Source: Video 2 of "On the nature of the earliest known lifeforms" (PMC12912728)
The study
The authors turned a Gram-positive bacterium (Exiguobacterium strain-Molly, isolated from freshwater springs in the Dead Sea) into wall-less protoplasts, called EM-P. They grew these in half-strength tryptic soy broth with 7% Dead Sea Salt at 30 °C, studied their morphology and life cycle, and compared them with published images of Archaean microfossils.

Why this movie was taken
It is part of the description of how EM-P cells with intracellular vesicles reproduce. The paper describes these vesicles as hollow, with the cytoplasm lying in the spaces between them. One greyscale panel, no colour markers; it looks like phase contrast, which the paper uses for similar still images, but the method for this movie is not stated. Several cells are in the field. Scale bar 5 µm according to the caption. No clock is printed, and the frame interval, total duration and culture age are not given. The caption wording is plural and nearly the same for Videos 2 to 4, so it may not describe this file alone.

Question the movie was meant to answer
What is inside the intracellular vesicles of EM-P cells, and do the vesicle contents or the surrounding cytoplasm change?

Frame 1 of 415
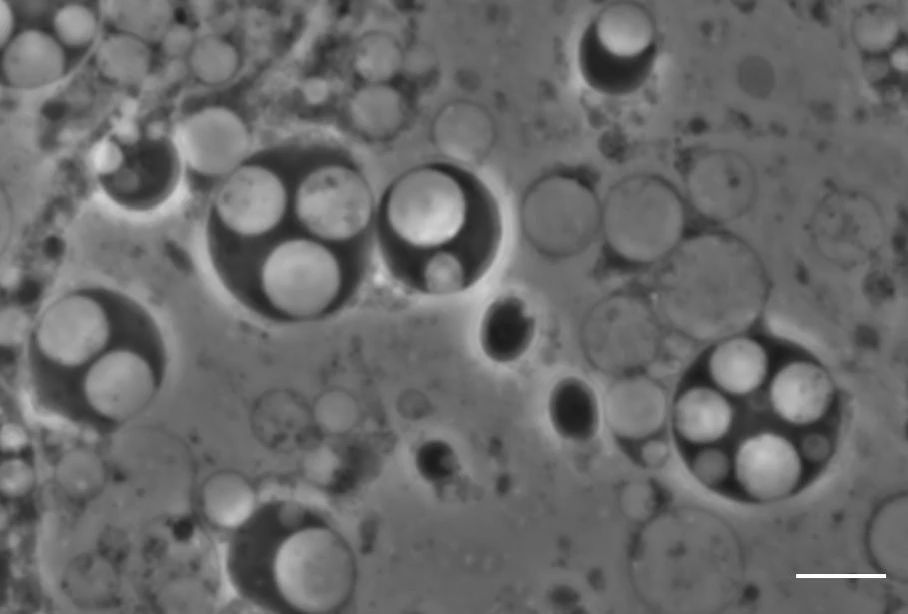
Without a wall, an EM-P cell is a membrane bag of dense cytoplasm, its form set by membrane tension, osmotic balance and the amount of membrane it makes. In wall-less Listeria, excess membrane drives irregular division and folds inward into vesicles that enclose outside fluid [PMC5123018]. Earlier work on EM-P also describes vesicles forming by invagination, with daughter cells then budding into the hollow lumen [PMC10963365]. A single frame cannot show either step.

The larger cells, roughly 7–10 µm across, are already heavily vesiculated. Their cytoplasm, dark because it is rich in proteins and ribosomes if this is phase contrast, is squeezed into the spaces between one to six round vesicles. The pale lumens fit a dilute, fluid filling, and their roundness suggests tense membranes. Several lumens are not featureless: small dark specks lie in or over vesicles of the three-vesicle cell and the most vesiculated one, and a single speck lies in the lower vesicle of the cell with two equal vesicles. These could be cytoplasmic buds, free particles or material on the membrane; whether they move within the vesicle boundary should help decide.

Compact cells without obvious vesicles sit nearby, among pale spheres lacking dense cytoplasm, probably released vesicles or lysed ghosts. The population therefore spans several states, though their order is unknown. The movie can test whether vesicle contents move or accumulate, and whether the surrounding cytoplasm thins or is lost.

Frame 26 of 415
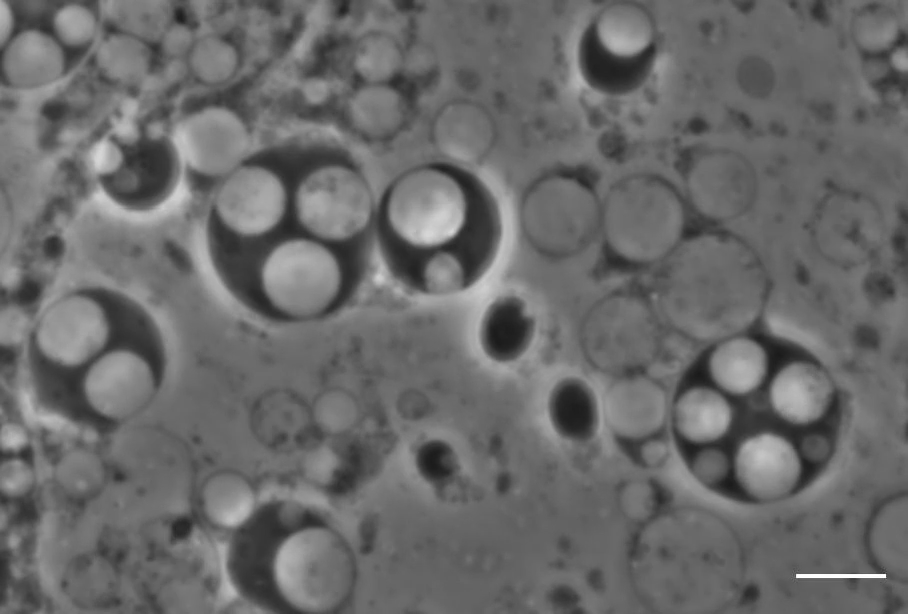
The vesicle lumens behave as fluid compartments carrying small loose particles, while the cells around them hold steady. In the three-vesicle cell, the specks in the upper two vesicles change position between successive images, and those in the speckled vesicle of the most vesiculated cell also shift, yet the vesicle outlines stay put. The cell with two equal vesicles gives the simplest case: one small speck in its lower vesicle drifts by more than a micrometre, to the neighbourhood of the membrane and then along it. This motion fits Brownian movement in a watery filling, and it weakens the idea that these specks are fixed cytoplasmic buds. Particles sliding along the membrane remain possible, and nothing here shows whether they are living daughter cells or debris.

Specks also rearrange inside several pale spheres outside the cells. In the uppermost one beside the most vesiculated cell, a distinct dark particle shifts by a few tenths of a micrometre and then fades. These spheres too enclose fluid with mobile particles, which is compatible with either released vesicles or lysed ghosts.

The dense cytoplasm neither thins nor retreats, and no vesicle visibly grows, fuses or opens. Specks do not clearly accumulate, so their origin remains unseen.

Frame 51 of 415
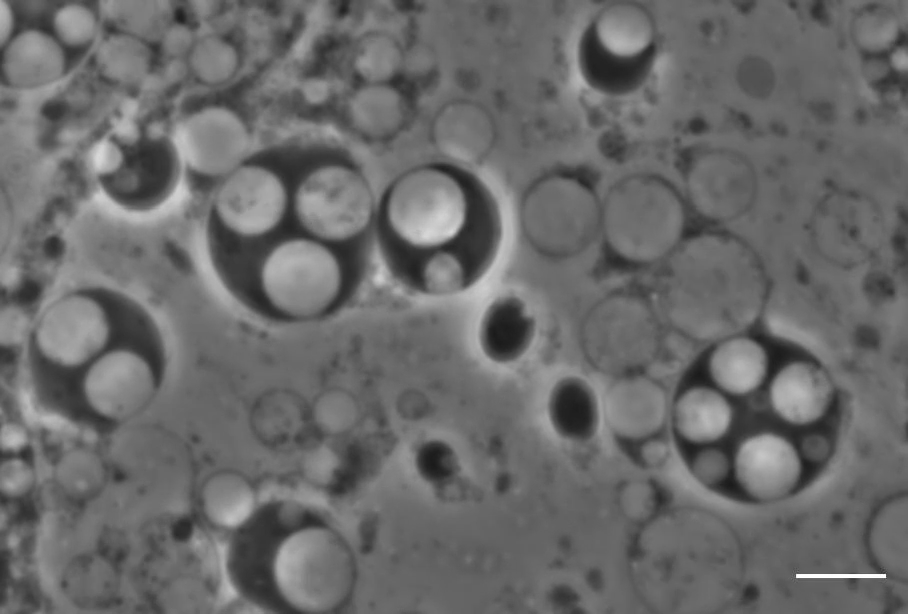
The vesicle contents keep moving while the cells stay the same, and the motion now looks three-dimensional. In the most vesiculated cell, the vesicle nearest the neighbouring pale spheres shows a small dark speck partway through the interval that is gone by its end. In one of those pale spheres, a speck likewise appears, shifts and fades. The likeliest reading is that particles diffuse through the fluid and drift in and out of focus, so a speck appearing or vanishing does not mean it was made or destroyed, and single-frame counts cannot show accumulation.

Not all particles roam equally. In the speckled vesicle of the most vesiculated cell, the specks rearrange but stay mostly in the half facing the cell's outer edge, perhaps loosely attached to the membrane or to one another. The specks in the three-vesicle cell's upper vesicles also keep rearranging.

Vesicle sizes and the dense cytoplasm between them do not visibly change, so there is still no sign of budding, release or cytoplasmic loss.

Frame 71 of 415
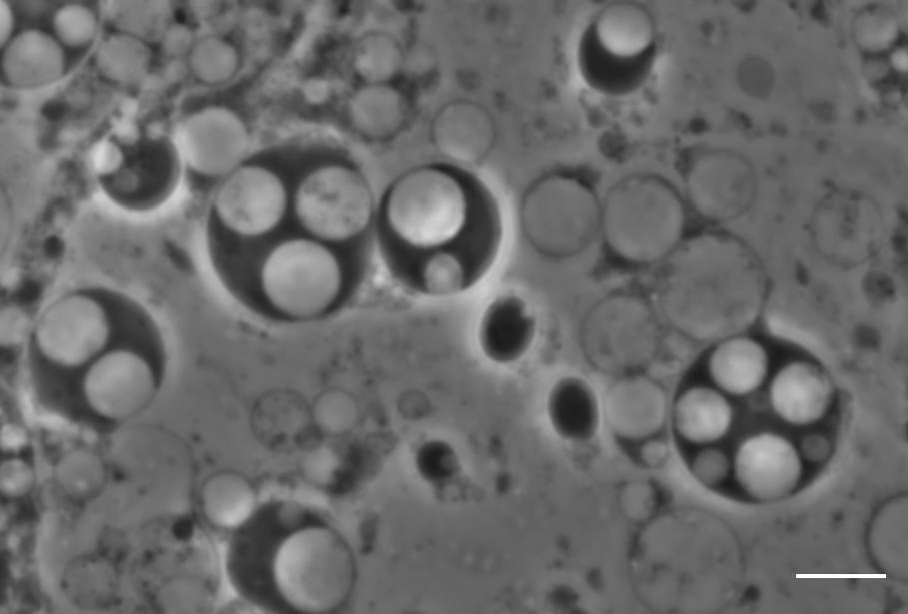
The vesicles of a single EM-P cell behave as separate compartments with different contents. In the three-vesicle cell, specks keep rearranging in the upper two vesicles, with a cluster in the one nearest the neighbouring cell loosening and regrouping, while the lower vesicle stays almost clear. Its faint central shading holds still, so it is probably optical rather than a particle. If these lumens were openly connected, mobile particles might be expected to spread among them, so the difference suggests sealed vesicles that formed with, or later gained, different loads. The interval may simply be too short to see exchange.

In the speckled pale sphere below that cell, dark specks along one edge stay put while those inside shift. Some particles are therefore probably held at the membrane and others free, but this does not distinguish a released vesicle from a lysed ghost.

The cytoplasm and vesicle outlines remain unchanged, so the movement still looks like passive diffusion rather than a reproductive step.

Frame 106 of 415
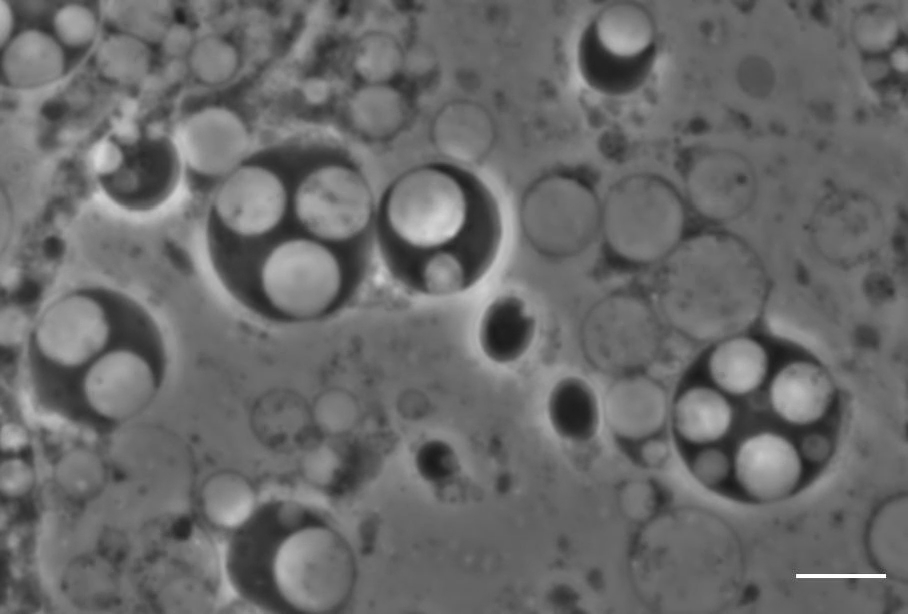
The particles stay mobile but confined, and the EM-P cells do not visibly advance toward release. In the uppermost pale sphere of the group beside the most vesiculated cell, faint specks shift until one becomes a distinct dark particle, roughly half a micrometre across, which then stays near one side. It probably drifted into focus; the frames show no bud forming or particle crossing the membrane. The most vesiculated cell's top vesicle supports such depth motion: its faint speck is briefly bright instead of dark, then dark again, as a particle passing through focus can be. In the speckled vesicle of that cell, specks again rearrange mainly in the outward-facing half, supporting partial tethering or crowding there.

The largest pale sphere carries small dark beads along its rim that barely move, probably membrane-bound material or cytoplasmic remnants, while softer dark patches further in shift position. The fillings of these outer spheres nearly match the medium in contrast, so they are probably dilute, as expected of either released vesicles or leaky ghosts. The brighter lumens inside cells need not differ in composition, because surrounding dense cytoplasm can exaggerate their phase contrast. That cytoplasm remains unchanged.

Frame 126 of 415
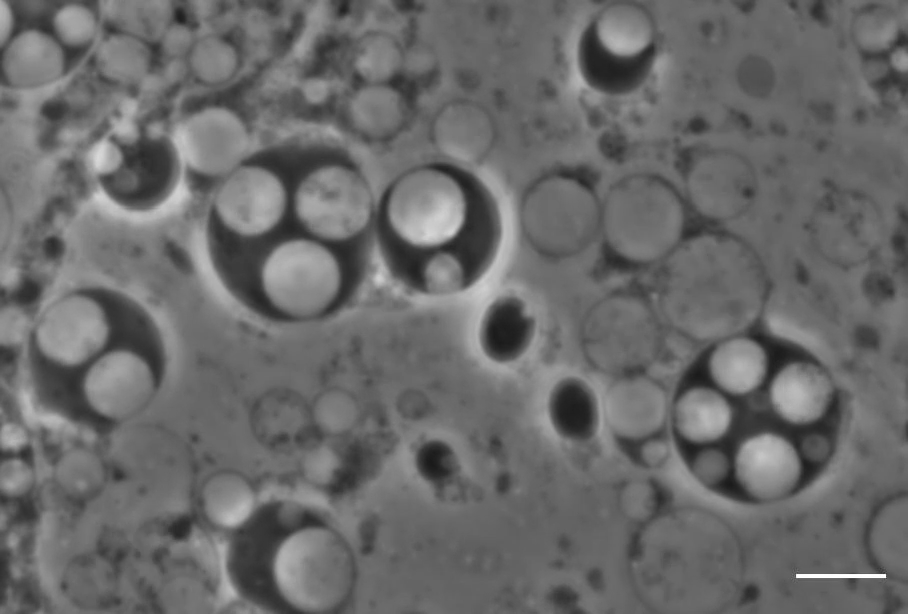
The particles keep diffusing inside closed compartments, and one now seems to slow near a membrane. In the uppermost pale sphere beside the most vesiculated cell, the distinct dark particle moves about 0.8 µm along and toward the rim early in the interval, then hardly moves. Weak adhesion could hold it there, as could the drag that a nearby membrane imposes on a diffusing particle. It neither crosses the boundary nor changes clearly in size, so the frames do not show a bud growing or leaving.

Even vesicles that look mostly empty can contain something: a tiny speck low in the top vesicle of the most vesiculated cell wanders along the lower part of the lumen, so faint in some images that it is easily missed. A clear lumen in one frame is therefore weak evidence of an empty vesicle.

Specks still rearrange in the three-vesicle cell's upper vesicles, while the cytoplasm between vesicles keeps its extent and density, with no sign of release or lysis.

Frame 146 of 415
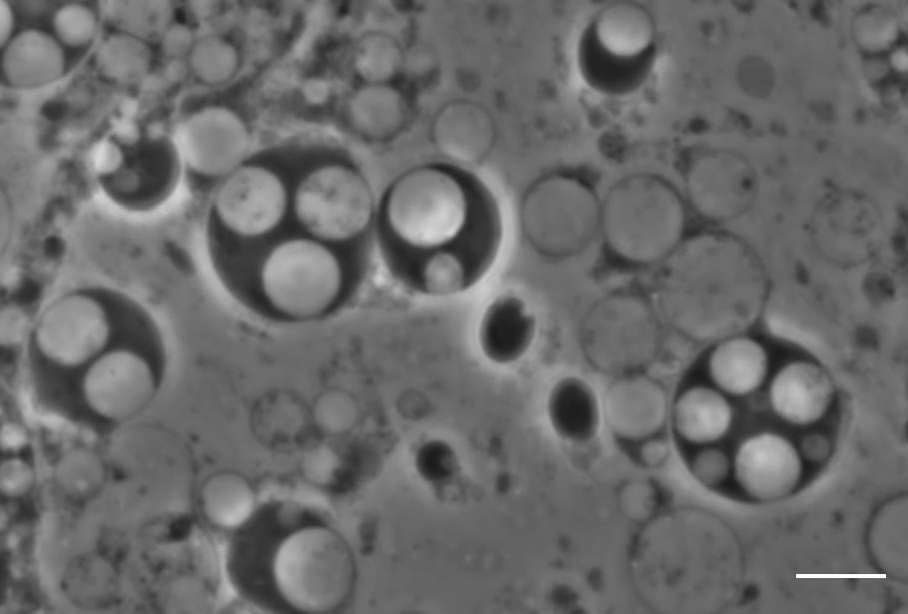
The particle in the uppermost pale sphere beside the most vesiculated cell is still mobile, so firm adhesion to the membrane now looks less likely. It moves slightly away from the rim and back, ending about half a micrometre from where it began, on the side from which it had come, and stays inside the sphere and similar in size. Drag from the nearby membrane or a loose tether would fit this better.

The isolated speckled sphere further out shows both behaviours together. Its inner specks scatter, line up and regroup within a few images, while several beads on its rim stay put. Such short-lived arrangements argue against a growing internal structure.

In the most vesiculated cell, the specks of the speckled vesicle still rearrange mainly toward the cell's outer edge, so that bias persists. Vesicle outlines and the surrounding dense cytoplasm show no clear change: particle motion continues without visible budding, release or cytoplasmic loss.

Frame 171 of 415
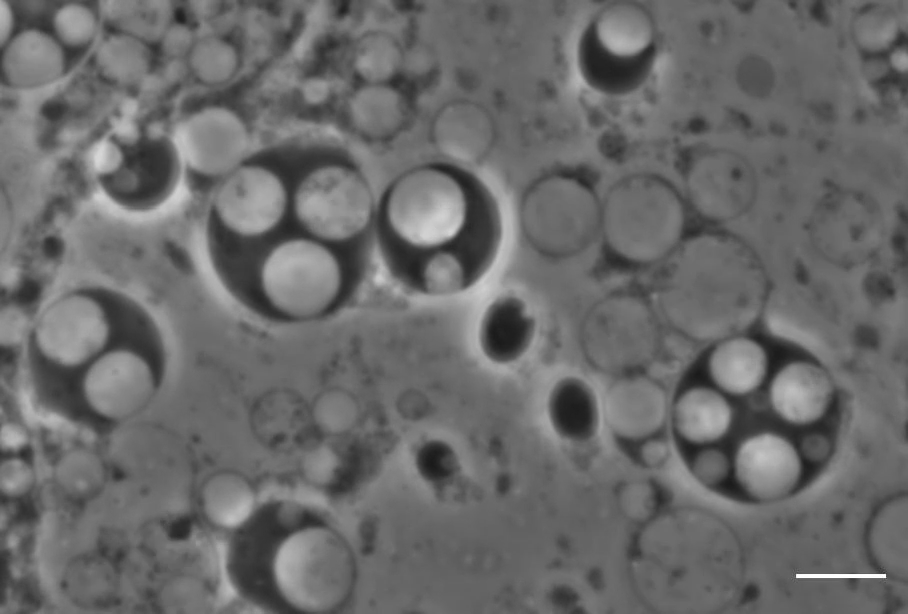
The particle in the uppermost pale sphere beside the most vesiculated cell now leaves the neighbourhood of the membrane, so it behaves as a free body in fluid. It first drifts a little along the rim, then reverses and moves inward, ending roughly 0.8 µm from where it began. A persistent bud or firm attachment would not allow this, and the loose tether suggested earlier is now less likely, though a long one is not excluded. The reversals fit Brownian motion better than directed swimming, but they do not show whether the particle is living.

Specks in the smaller pale sphere below the largest one come into view and rearrange, and those of the isolated speckled sphere regroup again. In the most vesiculated cell, the speckled vesicle keeps most of its specks toward the cell's outer edge, so crowding or weak attachment may still operate there.

The dense cytoplasm and vesicle outlines do not visibly change: contents are mixing without visible growth, budding or release.

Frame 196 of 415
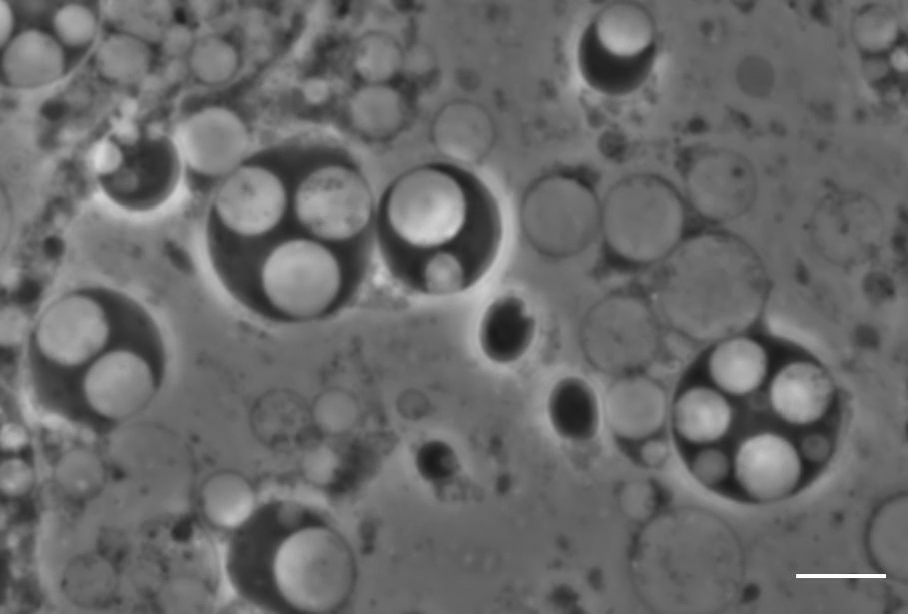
The particle in the uppermost pale sphere beside the most vesiculated cell stays off the membrane but makes only a small excursion, a few tenths of a micrometre inward and back to nearly its starting point. A free particle diffusing in fluid can do this by chance, and so can one on a long tether, so this interval does not separate the two.

In the three-vesicle cell, the specks of the upper vesicle nearest the neighbouring cell gather into a loose row across its upper half, having been more scattered. Earlier groupings here broke up, so this is probably another transient arrangement, though weak stickiness between particles could favour it. The lower vesicle remains nearly clear, which extends the evidence that these lumens do not exchange particles freely.

The speckled vesicle of the most vesiculated cell begins to lose its outward bias: its darkest speck leaves the outward-facing half and ends near the vesicle's midline, while smaller ones stay toward the cell's outer edge. In the isolated sphere, specks briefly form a curved line and then break it up. Vesicle outlines and dense cytoplasm are unchanged, so motion within the compartments is still not accompanied by visible growth, budding or release.

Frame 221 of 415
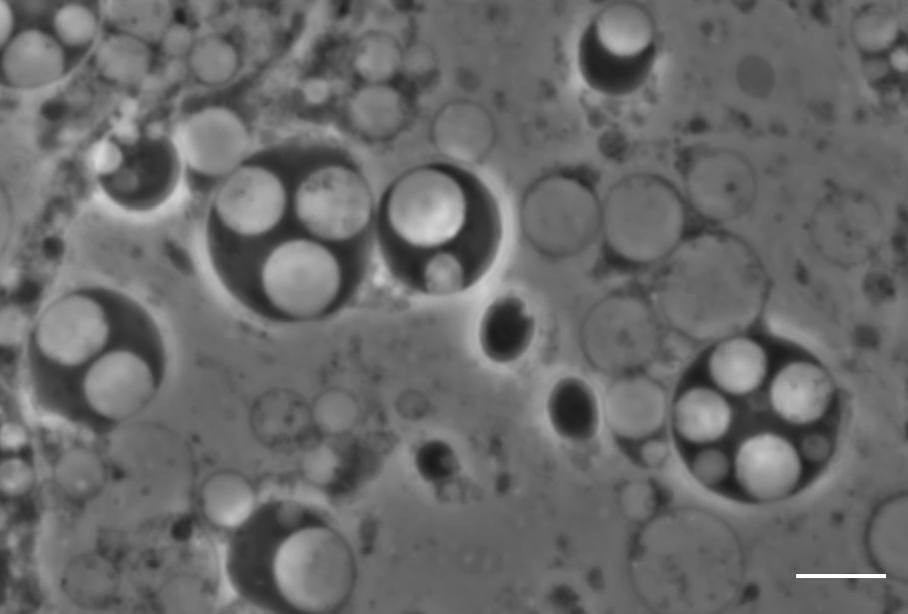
The free particle in the uppermost pale sphere beside the most vesiculated cell moves further into the lumen, ending nearly 1 µm from where it started and only about a third of the way from the sphere's centre to its membrane. It covers this distance in uneven steps with small reversals and keeps roughly the same size. Diffusion through fluid still explains this best, and any tether would now have to be long.

In the three-vesicle cell, the loose row of specks in the upper vesicle nearest the neighbouring cell breaks up again, so it was a transient arrangement rather than an assembling structure. The speckled vesicle of the most vesiculated cell also loosens its pattern: a distinct speck appears near the middle of the lumen while others remain toward the cell's outer edge. Crowding or weak, reversible sticking fits that better than firm anchoring of the whole group.

The dense cytoplasm and vesicle outlines do not visibly change, so nothing yet links this motion to daughter-cell formation or release.

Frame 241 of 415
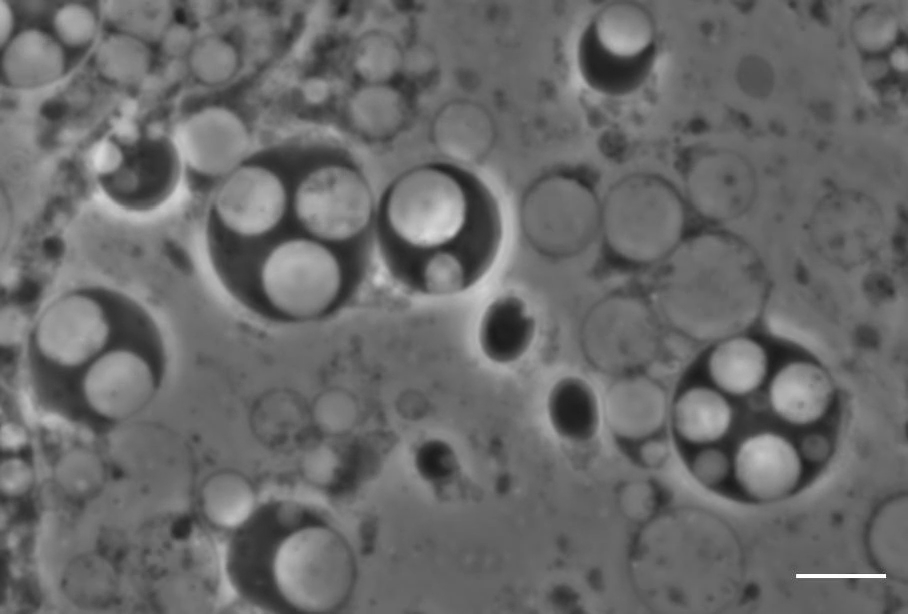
The speckled vesicle of the most vesiculated cell holds at least one particle that can cross much of its lumen, so the outward bias is not a strict barrier. The distinct dark speck seen near mid-lumen wanders to the side facing the cell's interior, and in the next image a similar one lies below the lumen's centre, nearly 0.9 µm away if it is the same particle. Others remain near the outer edge, so any sticking there is partial or reversible.

The larger particle in the uppermost pale sphere wanders in smaller steps, and ends only about half a micrometre from its starting point. Slower diffusion of a larger body could explain the contrast, though fluid viscosity may also differ.

In the three-vesicle cell, specks again gather in the upper half of the vesicle nearest its neighbour, as they did before dispersing earlier. Weak stickiness is possible, but no stable structure has formed. Vesicle outlines and dense cytoplasm stay unchanged, with no budding or release.

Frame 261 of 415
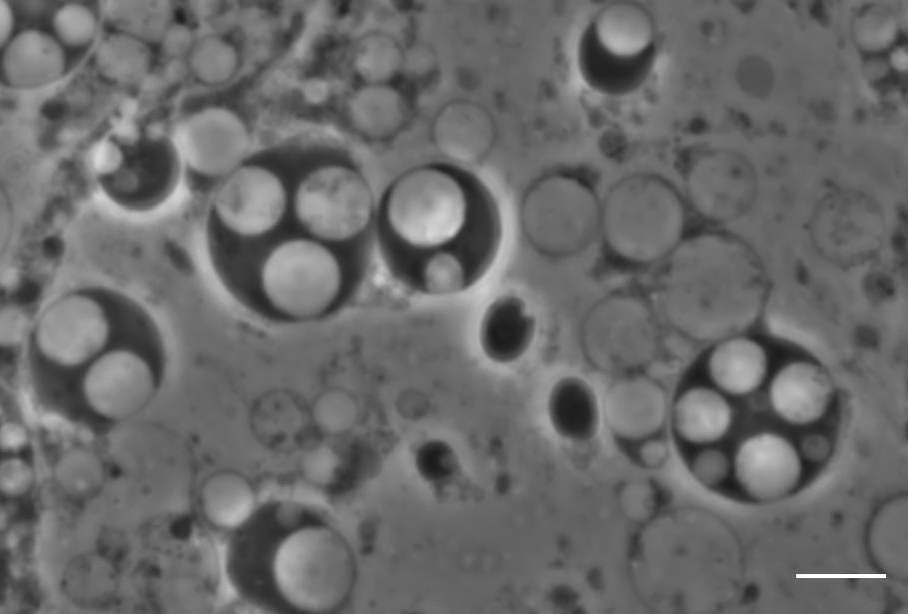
The particle in the uppermost pale sphere beside the most vesiculated cell probably moves in depth as well as in the plane of focus, as a body diffusing freely in fluid should. It barely moves at first, jumps roughly 0.6 µm toward the membrane, then shifts a few tenths of a micrometre more and ends paler, still in the outer part of the sphere and about 0.7 µm from the rim. The loss of contrast at a nearby position fits partial loss of focus, and the shifts argue against adhesion or a short tether.

The largest pale sphere ends with a clear dark speck within its outline, in addition to its nearly fixed rim beads, so it too seems to hold mobile material, though the speck could lie on the membrane above or below focus.

In the speckled vesicle of the most vesiculated cell, the speck below the lumen's centre blurs until it is hard to see, while others stay near the outer edge. The dense cytoplasm and vesicle outlines hold steady, with no budding or release.

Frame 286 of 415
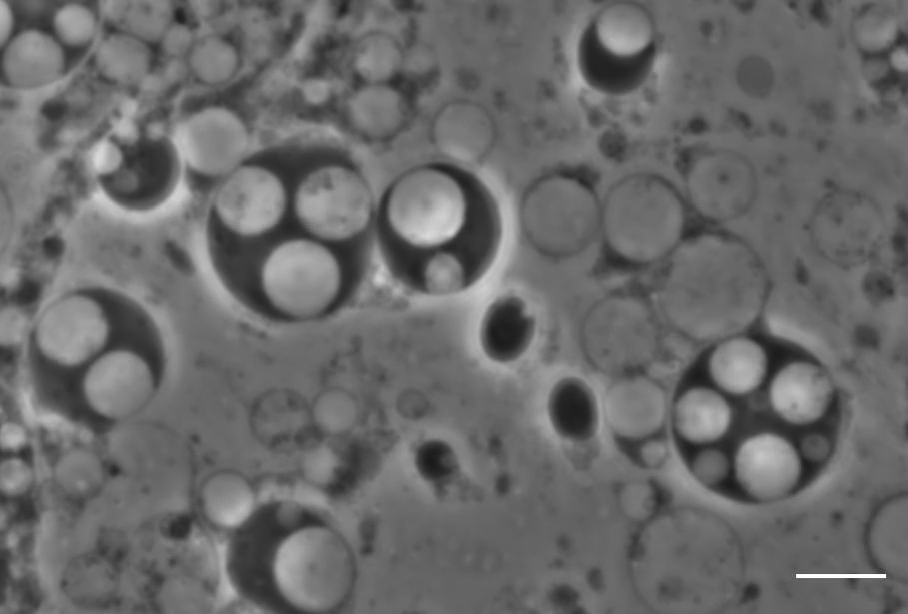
The particles keep wandering through closed, fluid-filled compartments, and the EM-P cells around them still show no reproductive step. In the uppermost pale sphere beside the most vesiculated cell, the paler particle lingers in the outer part of the lumen for most of the interval, then moves about 0.7 µm inward and ends close to the sphere's centre. Its contrast stays reduced throughout, so it probably remains partly out of focus while it diffuses.

In that cell's speckled vesicle, one or more dark specks come into view low in the lumen from about midway and remain to the end, while others stay toward the outer edge. Most of the lumen therefore seems accessible, and any retention at the outer edge looks partial.

The speck within the largest pale sphere's outline fades and reappears in shifting places before being lost, which favours mobile material over a fixed membrane bead, though it could lie outside the sphere. Vesicle outlines and the dense cytoplasm remain unchanged, without budding, fusion or release.

